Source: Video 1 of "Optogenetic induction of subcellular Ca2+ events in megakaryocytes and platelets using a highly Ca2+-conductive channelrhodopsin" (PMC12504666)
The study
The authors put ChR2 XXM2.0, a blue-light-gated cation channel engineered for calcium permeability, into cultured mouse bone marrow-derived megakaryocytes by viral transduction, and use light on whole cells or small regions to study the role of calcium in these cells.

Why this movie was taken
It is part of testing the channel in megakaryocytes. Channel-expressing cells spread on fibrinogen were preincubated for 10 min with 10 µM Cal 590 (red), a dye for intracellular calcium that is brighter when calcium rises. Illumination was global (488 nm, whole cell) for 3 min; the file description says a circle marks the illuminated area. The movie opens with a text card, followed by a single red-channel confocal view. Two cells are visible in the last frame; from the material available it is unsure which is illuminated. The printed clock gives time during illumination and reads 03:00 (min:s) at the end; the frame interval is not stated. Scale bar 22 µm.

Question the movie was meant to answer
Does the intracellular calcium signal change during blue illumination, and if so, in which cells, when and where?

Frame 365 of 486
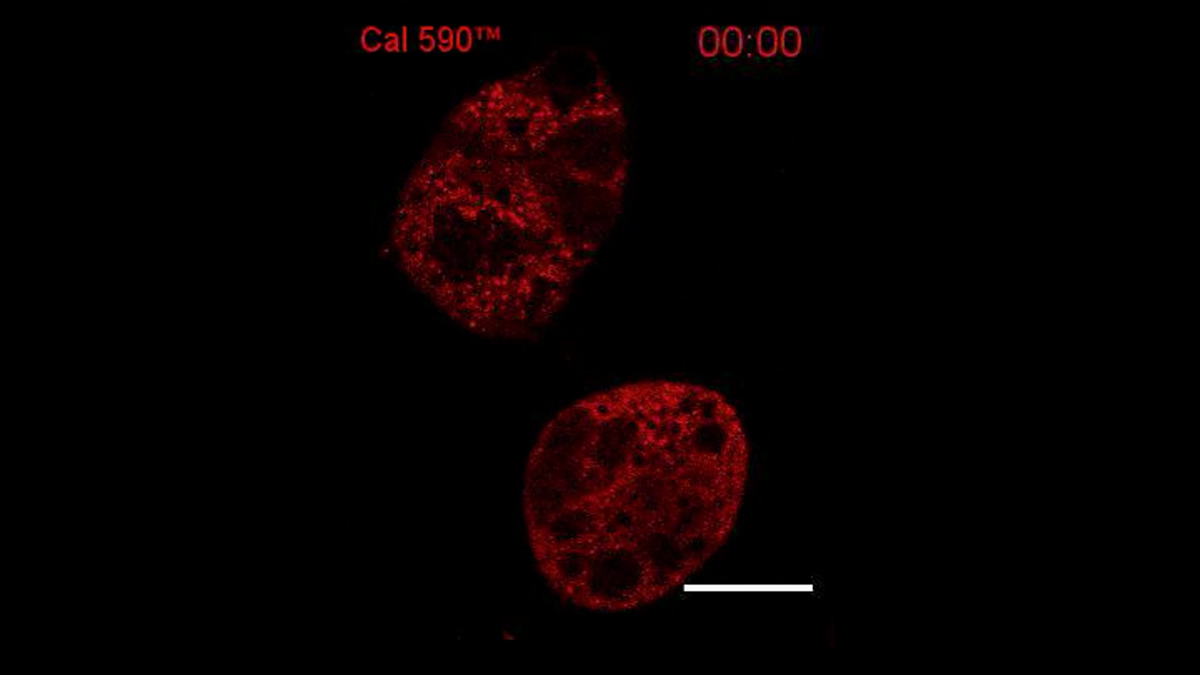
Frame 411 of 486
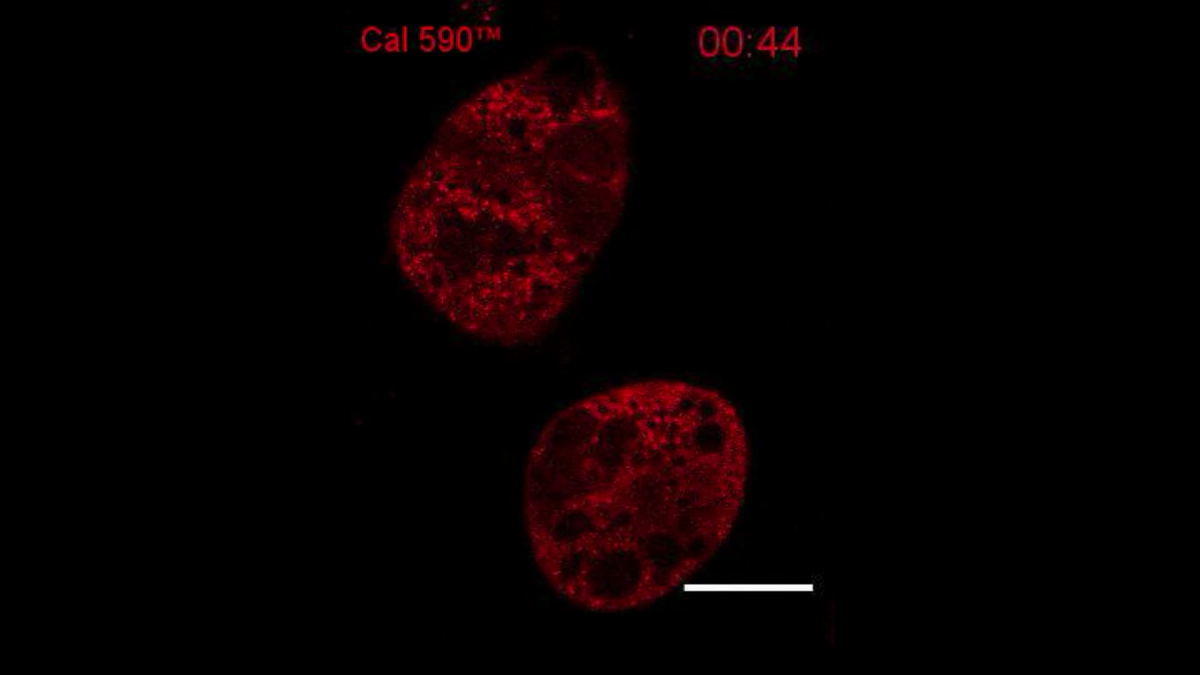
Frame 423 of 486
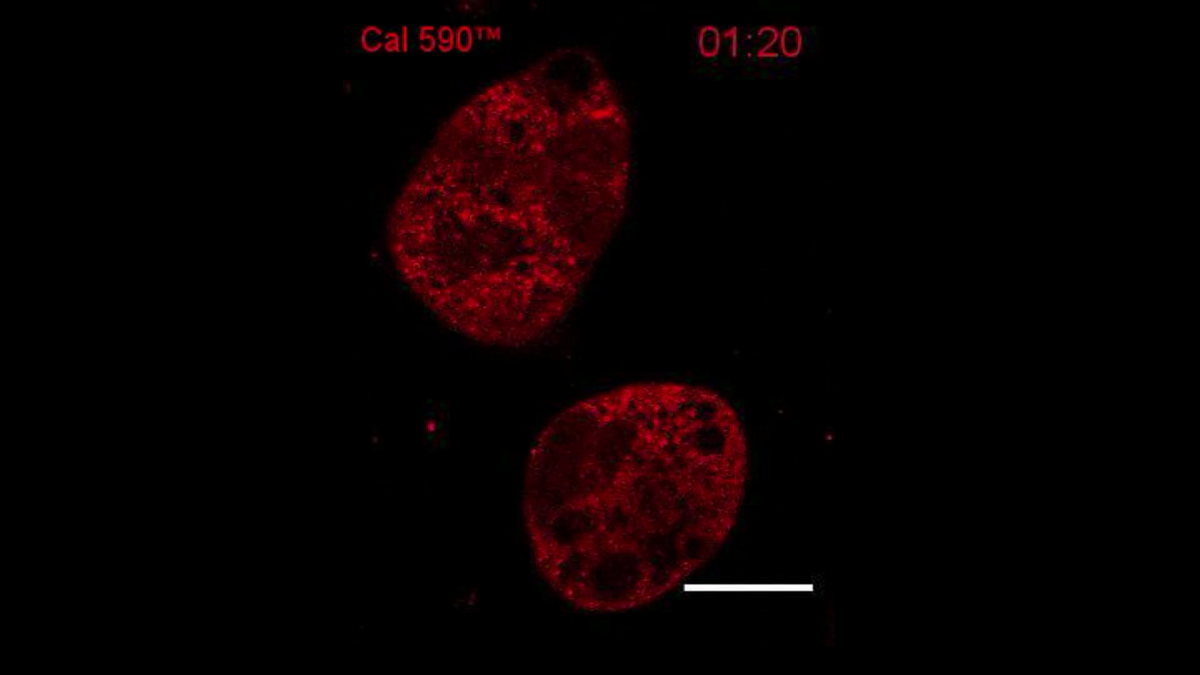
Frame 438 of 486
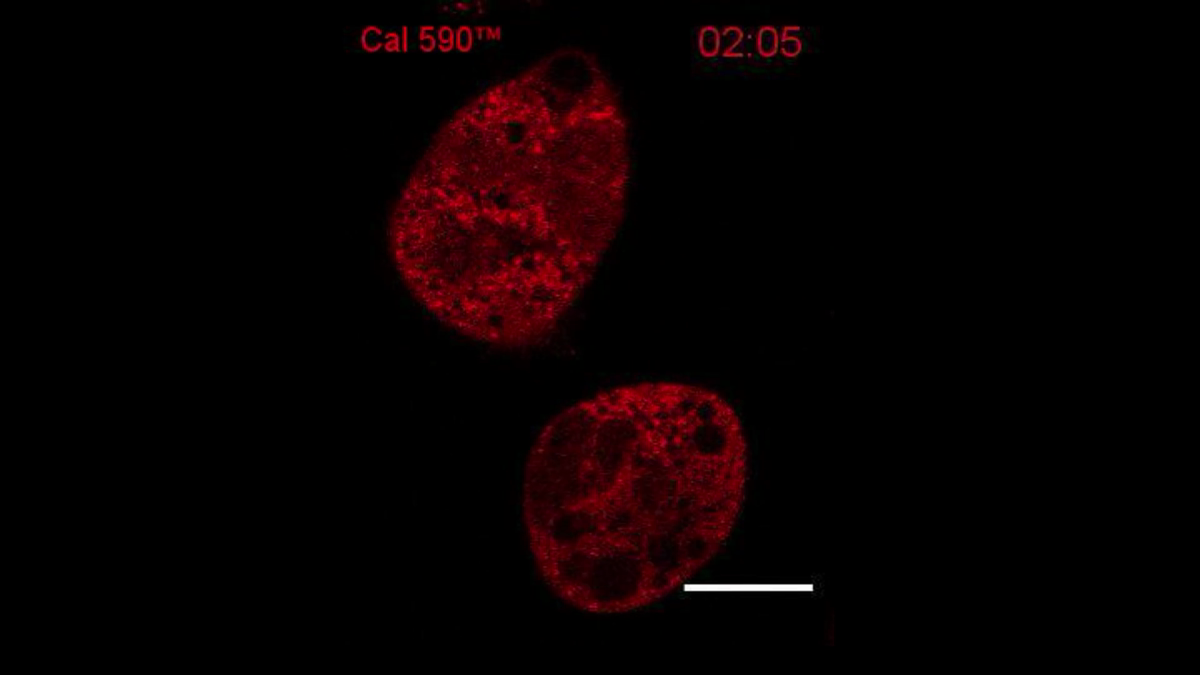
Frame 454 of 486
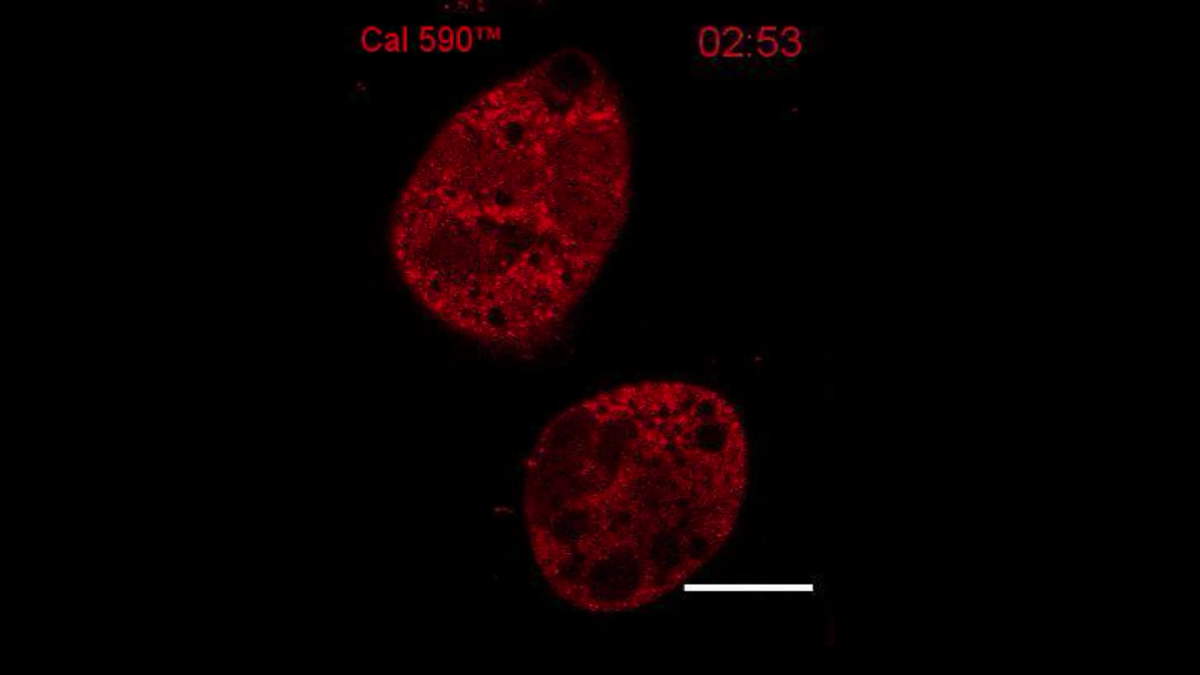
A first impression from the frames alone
The smooth lobes of the lit cell fill with Cal 590 signal until they nearly match the cytoplasm, while the neighbour's dim lobes stay dim. Seen: the lobes start as the dimmest large regions and reach about three times their starting signal (earlier notes), so by 02:51 the contrast between lobe and cytoplasm has largely gone. The neighbour's comparable dim regions keep their contrast. Known: small ions can pass nuclear pores, and nuclear calcium can affect transcription. Inference: if these are nuclear lobes, direct optogenetic entry at the plasma membrane may load the polyploid nucleus with calcium within minutes. The larger proportional rise may only mean that these regions hold little trapped dye, which would make them the cleanest place to read free calcium. Cytoplasm above or below the lobe could also contribute.

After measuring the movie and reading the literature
Calcium dye brightens in probable megakaryocyte nuclear lobes
In the one megakaryocyte whose light-gated calcium channel was opened for three minutes, calcium-dye signal rose in all three smooth, probably nuclear lobes, two of which came close to the brightness of smooth cytoplasm, while two comparable lobes of the one unlit neighbour stayed dim.

This movie holds one lit megakaryocyte and one unlit neighbour, with no DNA stain and no z-stack. Whether the smooth lobes are nuclei, and whether all the added light is calcium inside them, therefore stays untested. A structure test also counts partly against a clean reading: the lit cell's internal pattern decorrelates from its start (0.27-0.67) far more than the neighbour's (0.86-0.87), so its organelles or the optical plane moved.

The observation itself holds. In 3 of 3 lobes of the lit cell the signal rises 2.7- to 3.0-fold in displayed units, while punctate cytoplasm rises 1.3- to 1.4-fold. Because the true zero is unknown the real fold could be nearer 2. Two lobes reach 89% of smooth and 73% of punctate cytoplasm; the third reaches only 63% of punctate cytoplasm. In the neighbour, 0 of 2 lobes rise beyond 15%, and contrast stays. ROI tracking and size do not change this.

The lobes resemble DAPI-positive, channel-poor lobes in Figs 1e and 7b and Supplementary Fig 2. For the first 90 s lobes A and B rise in parallel with cytoplasm between puncta. Calcium passing freely through nuclear pores over a fixed, compartmentalised dye background would look like this, as known in neurons and HeLa cells. Dye-poor vacuoles gain only about 3-12 levels against 39-48 in the lobes, so overlying cytoplasm is unlikely to explain everything.

Other measurements do not fit a simple uniform rise. After 90 s cytoplasm between puncta is flat while A and B gain about 24 more levels. Brighter pixels gain less. One smooth region gains only 7 levels by 90 s against 22-26 in the lobes. The cell also spreads by 12-18%, as the paper reports later after such light. Changed sampling probably adds to the final convergence. Dye leaving the puncta does not look responsible: their excess is unchanged in 3 of 3 areas.

The paper prints these two cells in Fig 1g without remarking on the lobes, and plots whole-cell ratios in Fig 1h, about 1.63 against 1.04; mine is 1.61. The passages found do not mention nuclear calcium. The two other movies opened have no calcium dye.

Conclusion: a real brightening, most likely (about 0.6) nuclear calcium following cytosolic calcium. That is expected behaviour; only cell type and trigger are new. The transcription idea is untested.

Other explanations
1. Changed sampling: spreading or height change brings other cytoplasm into the plane. For: lit-cell area grows about 12-18%; structure decorrelates; one cytoplasmic spot darkens 33->11 as a hole appears; streaks appear in lobe A; the paper reports 1.2-fold spreading 20 min after such light (Supp Fig 5c). Against: a vacuole and two small holes gain only about 3-12 levels against 39-48 in the lobes, though at other depths and sizes; lobe drift at most 3 px. Main cause 0.2; partial contributor likely.
2. Trapped dye leaving puncta. For: late plateau of punctate areas. Against: puncta excess over local floor is unchanged in 3 of 3 punctate areas (22.9->22.7, 14.1->16.0, 13.5->16.9), and untransduced lit cells show about 1.04. Main cause 0.07.
3. Lobes are organelle-poor cytoplasm, not nucleus. For: smooth cytoplasm rises x1.6-2.2; no DNA stain. Against: rounded outlines, septum and likeness to Fig 1e. About 0.15, overlapping with the others.
4. Display, saturation or splicing. Against: no saturation, stable neighbour, smooth rise over 61 frames. Under 0.05. Offset does inflate ratios.
5. Nuclear dye behaviour or nuclear amplification. PMC8467696 says indicator affinity can change in the nucleus. Cannot be excluded; about 0.1.

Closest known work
Nearest opened: PMC1950097. Uncaged cytosolic calcium passes freely into nuclei of hippocampal neurons with Fluo-4, with virtually identical slopes and maxima. Same: an imposed cytosolic rise fills the nucleus. Differs: neurons, caged calcium, nuclear identity controlled. It also cites cell types where the nucleus seems insulated.
PMC8467696 (opened): cytosolic and nuclear calcium alike in HeLa with targeted sensors; warns about chemical dyes in nuclei. Differs: agonist, HeLa.
PMC11424491 (opened): XXM 2.0 in plants, cytosolic calcium; the passages searched do not treat nuclear calcium.
Not opened, abstracts only: PMC5454102 (Fluo-3 in Meg-01 under shear), PMC4405353 (NFAT4 needs a nuclear rise), PMC6373492 and PMC10705675 (cardiomyocyte nuclear calcium).
Left as new: only the cell type and trigger, i.e. a probable nuclear rise in one megakaryocyte with channelrhodopsin. No such report appeared in my searches.

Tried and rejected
Saturation, splicing, global gain: rejected. ROI drift and ROI size: ratios hold. Dye release from puncta: predicted a falling puncta excess, not found in 3 of 3 areas, and dropped as a main explanation. Nuclear lag: half-times of lobes (75-96 s) lie within those of smooth cytosol (57-117 s), so no lag or inward wave is claimed. Stable focus: tested and not upheld for the lit cell, structure correlation 0.27-0.67 against 0.86-0.87 in the neighbour. Purely additive uniform rise: not upheld (slope 0.62; one smooth region rises late). Repeat in other movies: no calcium dye in the two opened.

